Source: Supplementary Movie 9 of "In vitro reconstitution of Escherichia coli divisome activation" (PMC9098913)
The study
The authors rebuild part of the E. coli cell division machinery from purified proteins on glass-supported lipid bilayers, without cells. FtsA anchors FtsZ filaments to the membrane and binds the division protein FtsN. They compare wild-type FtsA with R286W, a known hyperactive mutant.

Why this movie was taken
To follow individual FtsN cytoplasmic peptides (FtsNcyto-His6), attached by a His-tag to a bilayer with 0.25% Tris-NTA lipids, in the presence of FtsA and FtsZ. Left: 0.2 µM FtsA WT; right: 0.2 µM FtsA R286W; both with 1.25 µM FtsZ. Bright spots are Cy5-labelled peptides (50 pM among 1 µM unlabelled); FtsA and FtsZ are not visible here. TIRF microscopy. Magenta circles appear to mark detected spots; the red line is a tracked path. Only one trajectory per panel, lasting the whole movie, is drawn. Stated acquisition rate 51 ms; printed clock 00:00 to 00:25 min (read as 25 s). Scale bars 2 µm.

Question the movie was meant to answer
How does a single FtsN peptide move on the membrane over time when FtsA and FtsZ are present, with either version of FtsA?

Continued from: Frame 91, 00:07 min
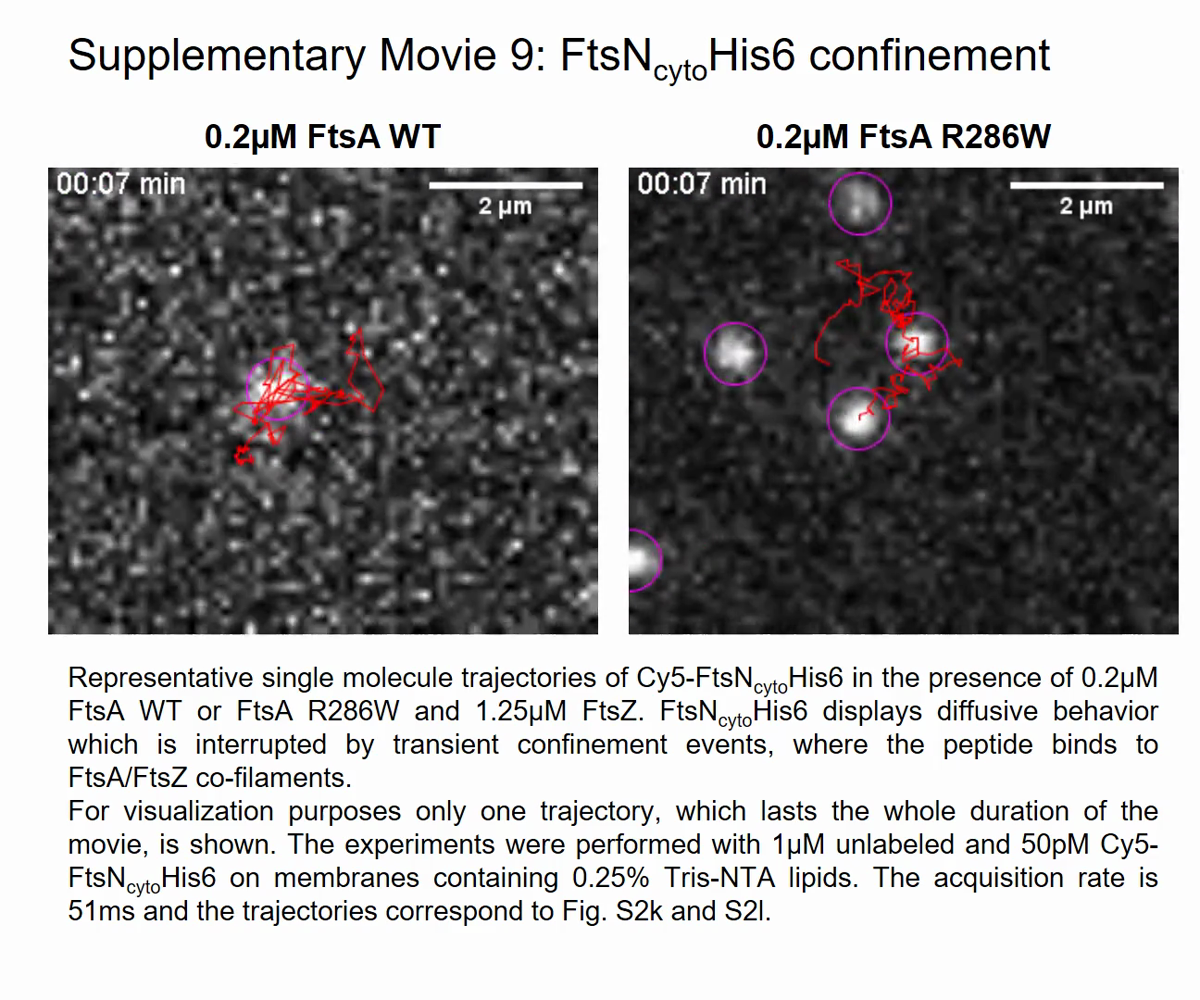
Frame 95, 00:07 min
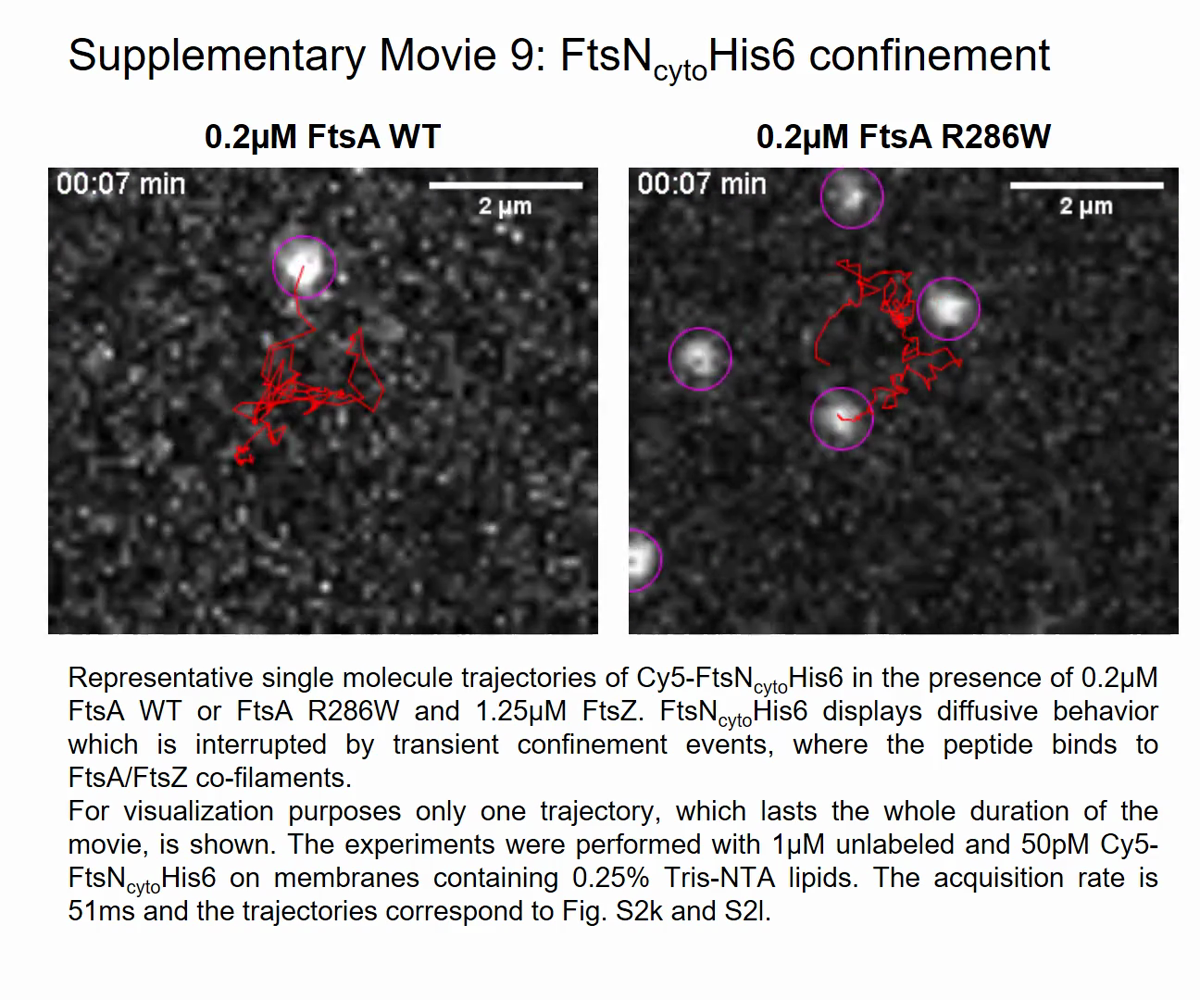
With wild-type FtsA, the tracked FtsN peptide breaks free of the patch it kept revisiting and slides about 1.6 µm onto membrane it had not explored. It goes in uneven steps, roughly 0.55 µm, then only 0.2 µm, then about 0.4 and 0.6 µm, all within about a third of a second by the clock. That pace fits the same free, lipid-anchored diffusion as before. The run is fairly straight, but a few random steps can line up by chance, and treadmilling filaments could not carry a peptide this far so quickly. The escape shows that the patch, if it is a filament bundle, holds FtsN only weakly.

With R286W, the tracked peptide does the opposite, staying within about 0.25 µm on its newly reached membrane, perhaps the start of another capture. The neighbour lingering in the second patch works its way out by about 0.6 µm, so its stay there was temporary too. A third peptide barely moves while another shifts about half a micrometre.

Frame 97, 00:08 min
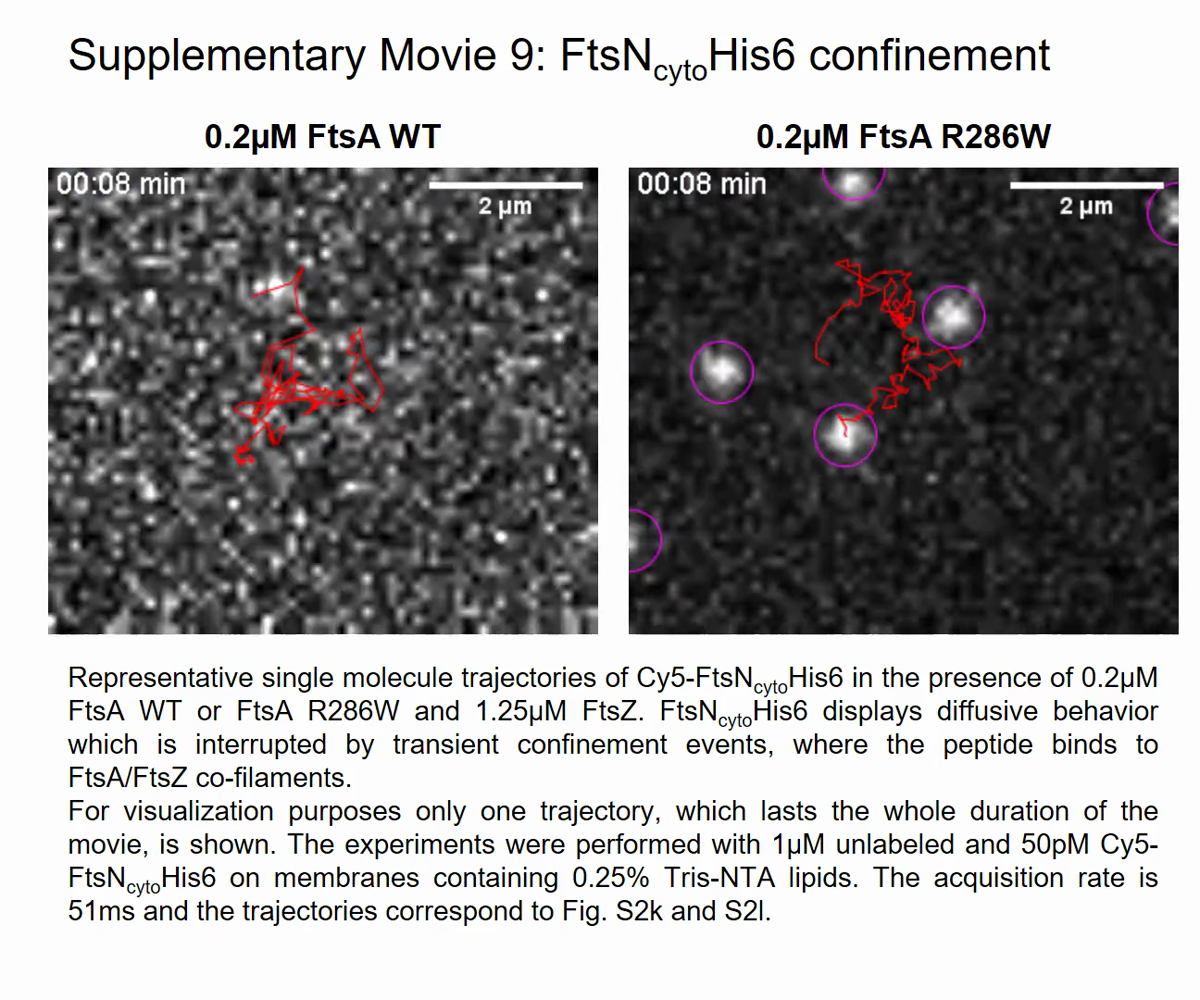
With wild-type FtsA, the tracked FtsN peptide is probably still sliding freely. It turns back by about 0.25 µm, then its path swings sideways by roughly 0.6 µm by the next frame shown. As it swings, its light spreads into a faint, drawn-out smear that is not marked as detected, so that last position is uncertain. Fast diffusion during the exposure would spread the dye's light this way; a brief Cy5 dimming could add to it. The fading is not evidence that the peptide left the membrane, since the smear beside its path is still clearly brighter than the noise.

With R286W, the tracked peptide moves only about 0.2 µm and stays compact, extending the slow phase that began in the last interval. Steps of about 0.1 µm are its usual pace so far, so this alone does not argue for capture by FtsA. A neighbour hardly moves, while another shifts about 0.3 µm and a new one enters at the field's edge.

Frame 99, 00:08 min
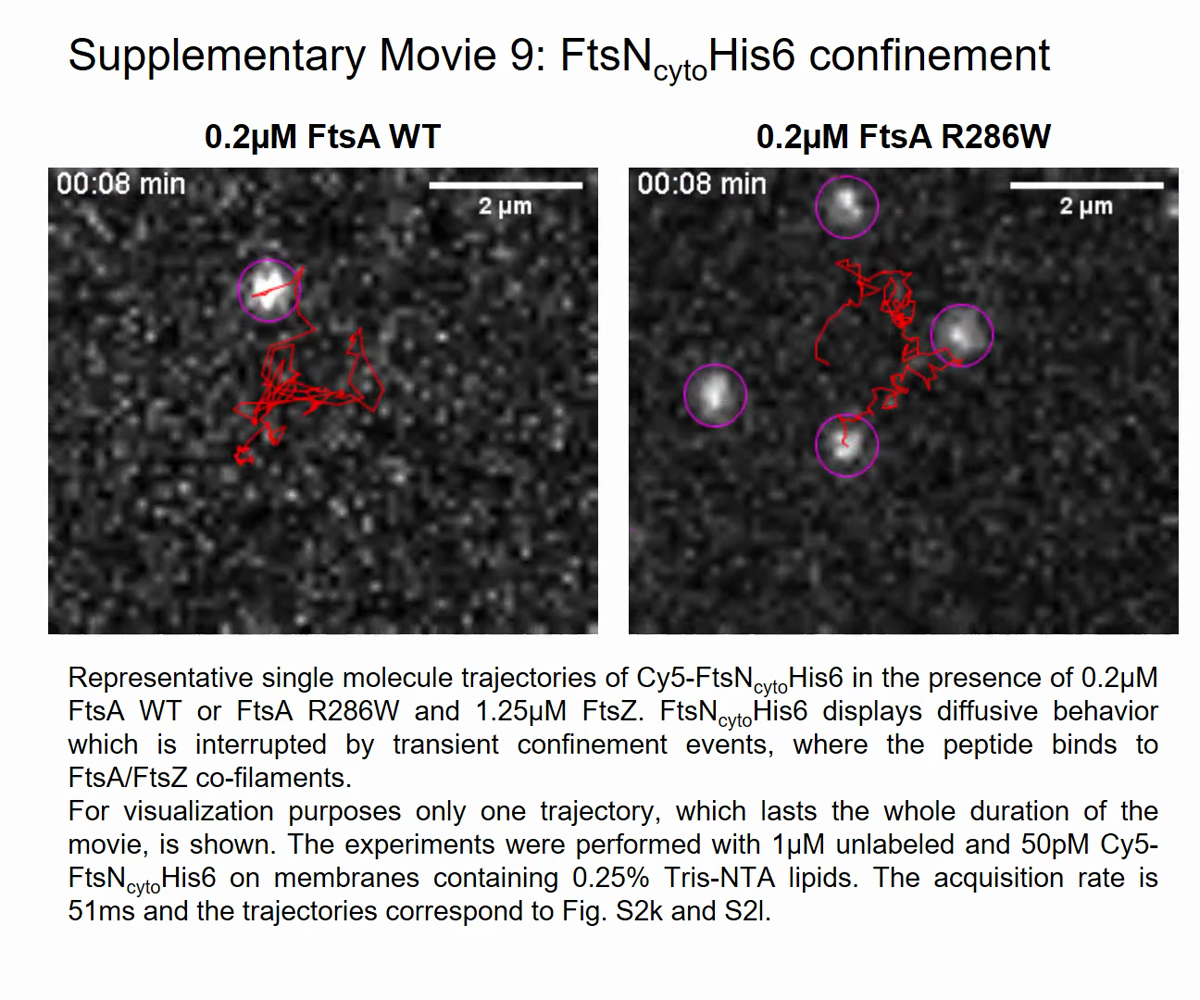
With wild-type FtsA, FtsN's tail is still on the membrane and has slowed sharply, as it would if FtsA had just caught it on a filament. The tracked peptide is bright and compact again, and is detected once more within about 0.2 µm of where it had faded, after its earlier 0.6 µm jump. Its return confirms that the fading was not detachment. Slower motion would gather the smeared light into a spot, though the end of a Cy5 blink would also brighten it. Two frames do not yet establish capture.

With R286W, the tracked peptide advances only about 0.15 µm, its usual pace, so its slow phase continues without adding evidence for binding. Three neighbours move roughly 0.2 to 0.5 µm each. All four shift in roughly the same direction, but their step sizes and timing differ, so simple stage drift explains this poorly. Only the wild-type peptide shows a change of pace here, too briefly to say that either FtsA holds FtsN longer.

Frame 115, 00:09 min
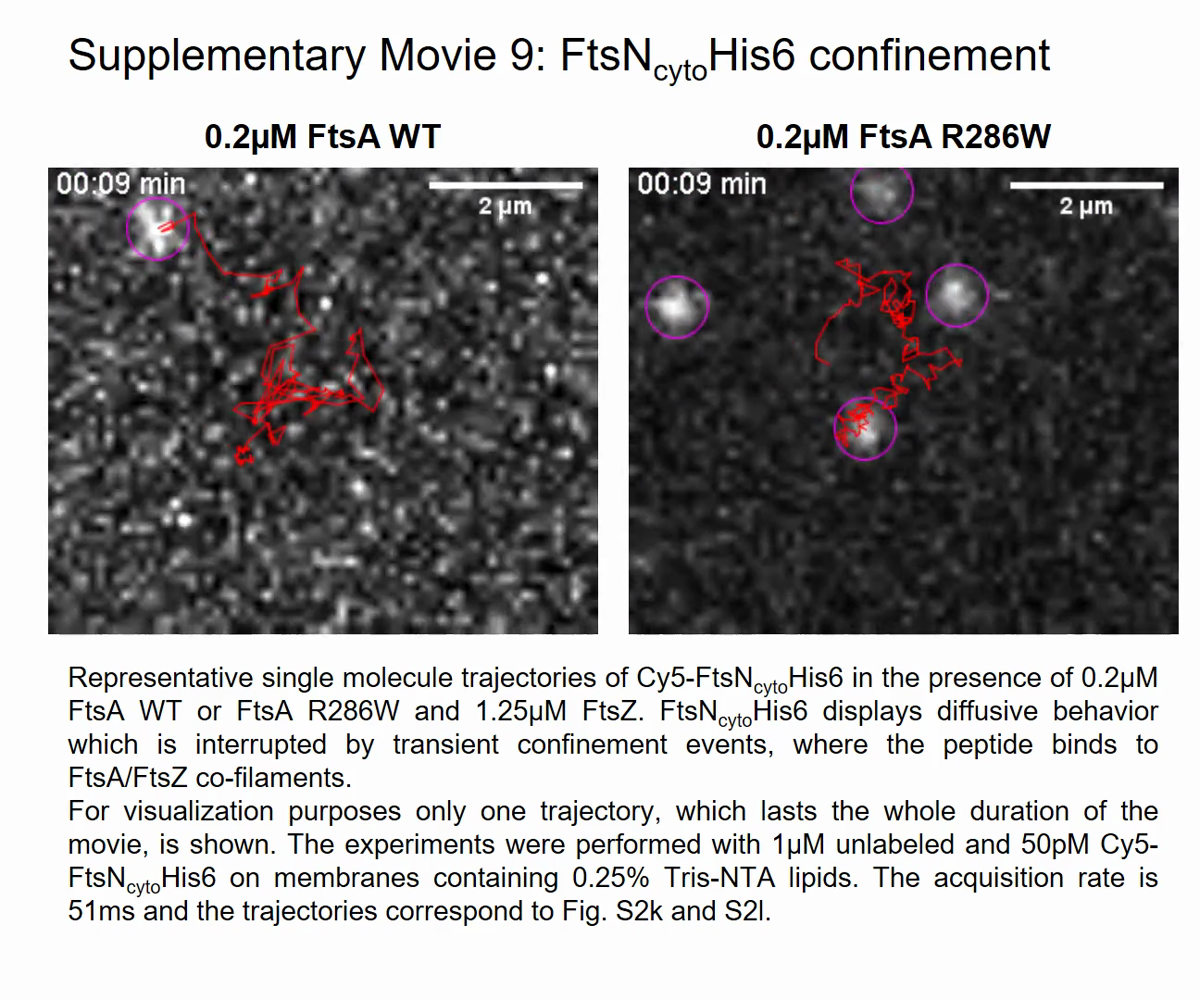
Wild-type FtsA probably did catch FtsN's tail when it slowed last time, and has now let it go. The tracked peptide stays within about 0.2 µm for roughly the first half of the interval, some 0.7 s by the clock, too compact for its free pace. It then moves off about 0.5 µm, runs nearly 1 µm onto new membrane within a few frames, and ends shuttling over about 0.5 µm. With no visible neighbour for comparison, only its earlier stop-and-go behaviour argues against drift. Its final back-and-forth is too brief to call recapture.

With R286W, the tracked peptide stays within about 0.5 µm throughout, its path folding into a third patch. It never becomes as still as the wild-type peptide just did, and steps this short would double back into such a patch by chance, so slow diffusion explains it as well as several brief captures do. A neighbour returns to the tracked peptide's second patch, lingers briefly and leaves, which a filament site, a defect or chance could explain. Another wanders over 1 µm, so the membrane stays fluid between slow places.

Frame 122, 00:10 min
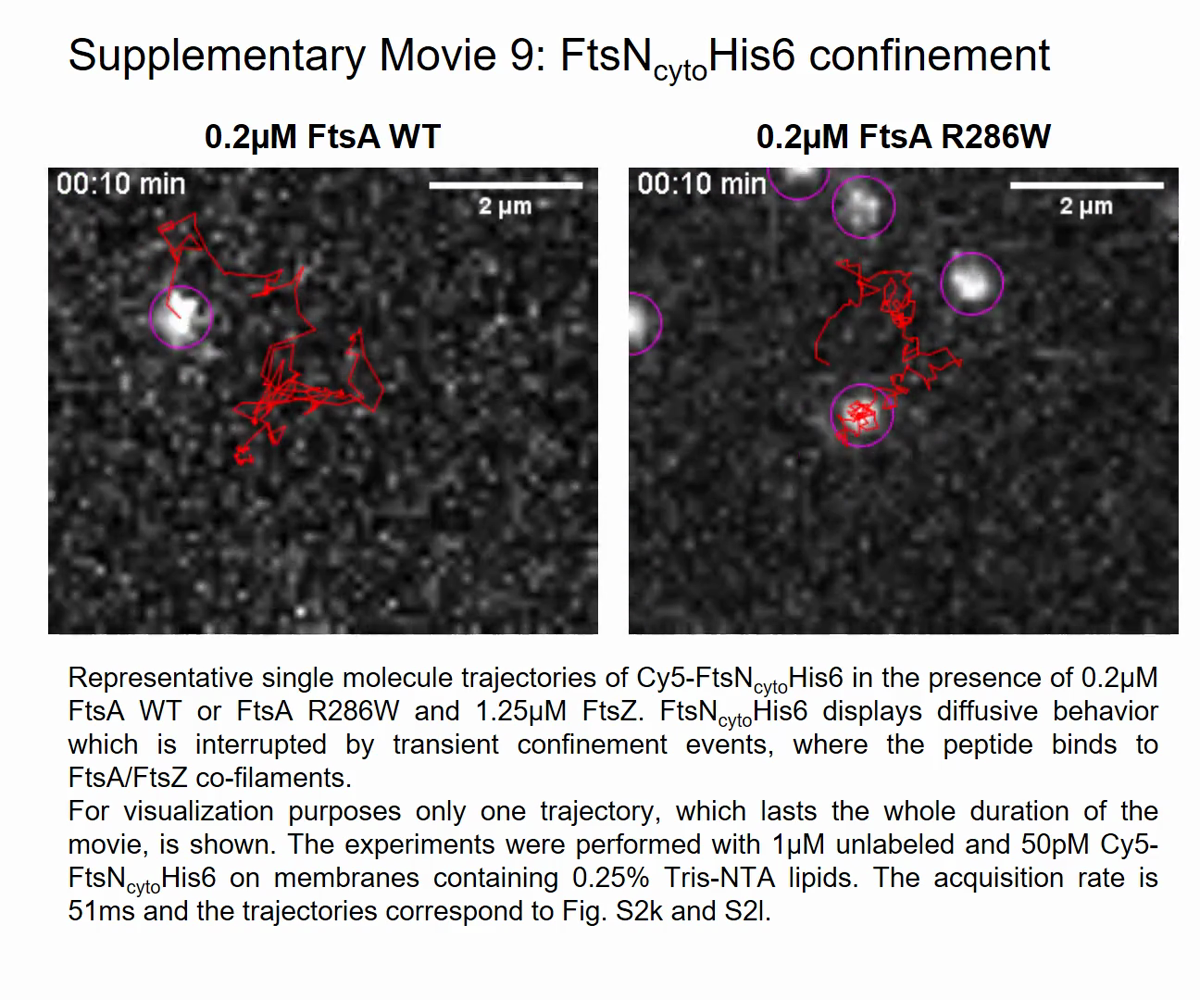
Wild-type FtsA has not firmly recaptured the tracked FtsN peptide, which remains mostly free and loiters only briefly. It moves little at first, takes excursions of about 0.5 µm, almost stops for one frame, then runs about 0.8 µm and turns by another 0.3 µm onto unexplored membrane. The near-stop could be a very short contact with an FtsA–FtsZ filament, but diffusion also gives occasional small steps. The loitering area spans over half a micrometre, looser than its earlier pauses, so the back-and-forth that closed the last interval probably was not binding.

With R286W, the tracked peptide stays within about 0.4 µm in its third patch, with steps of about 0.1 to 0.25 µm, close to its usual pace. Rapid capture and release by FtsA, too brief for single frames to resolve, could keep it this slow, but so could a more viscous or crowded membrane, and lingering here needs no lasting bond. Two neighbours wander a few tenths of a micrometre, and a third slips past the field's edge, where a peptide later reappears, possibly the same one.

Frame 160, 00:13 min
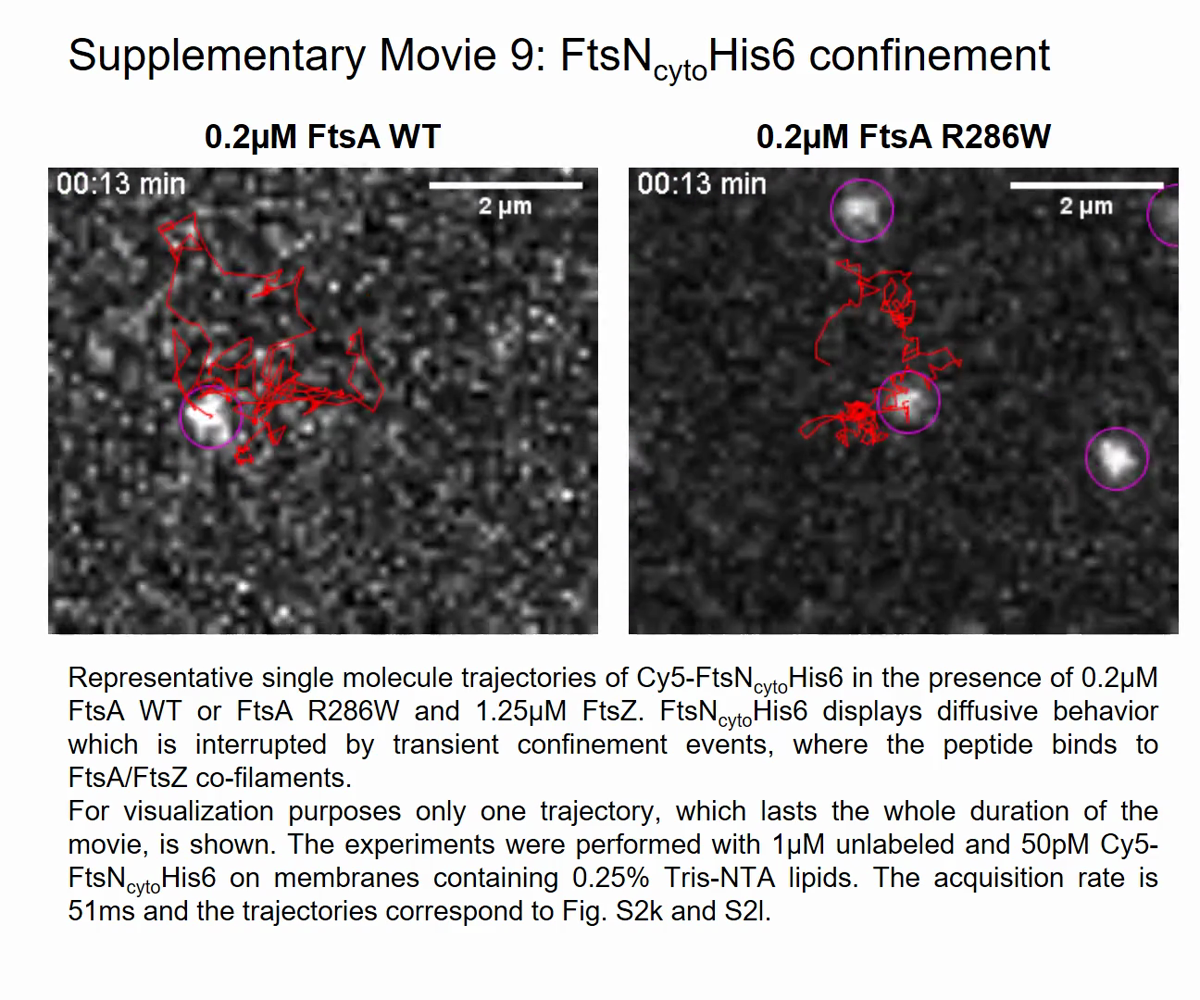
FtsN's tail returns to membrane it visited before under both FtsA versions, and wild-type FtsA probably catches it there. The tracked peptide runs about 1 µm back to the edge of its old patch, works along it, and then stays within about 0.2 µm for roughly two thirds of a second by the clock, almost motionless at the end. That is too still for its free pace, so a short capture by an FtsA–FtsZ filament is likely. It then moves about 0.7 µm away, ranges up and back, and slows again at the patch's margin as the interval ends.

With R286W, the tracked peptide strays about 0.75 µm from its third patch and returns within about a second, then leaves by about 0.6 µm to the lower end of its second patch. Recapture by a neighbouring filament would explain this, though a random walk also retraces ground. One neighbour stays within about 0.2 µm for roughly the last second, while another travels about 3 µm in one general direction. That is far faster than treadmilling, and its neighbours do not follow, so it is probably free diffusion rather than flow.

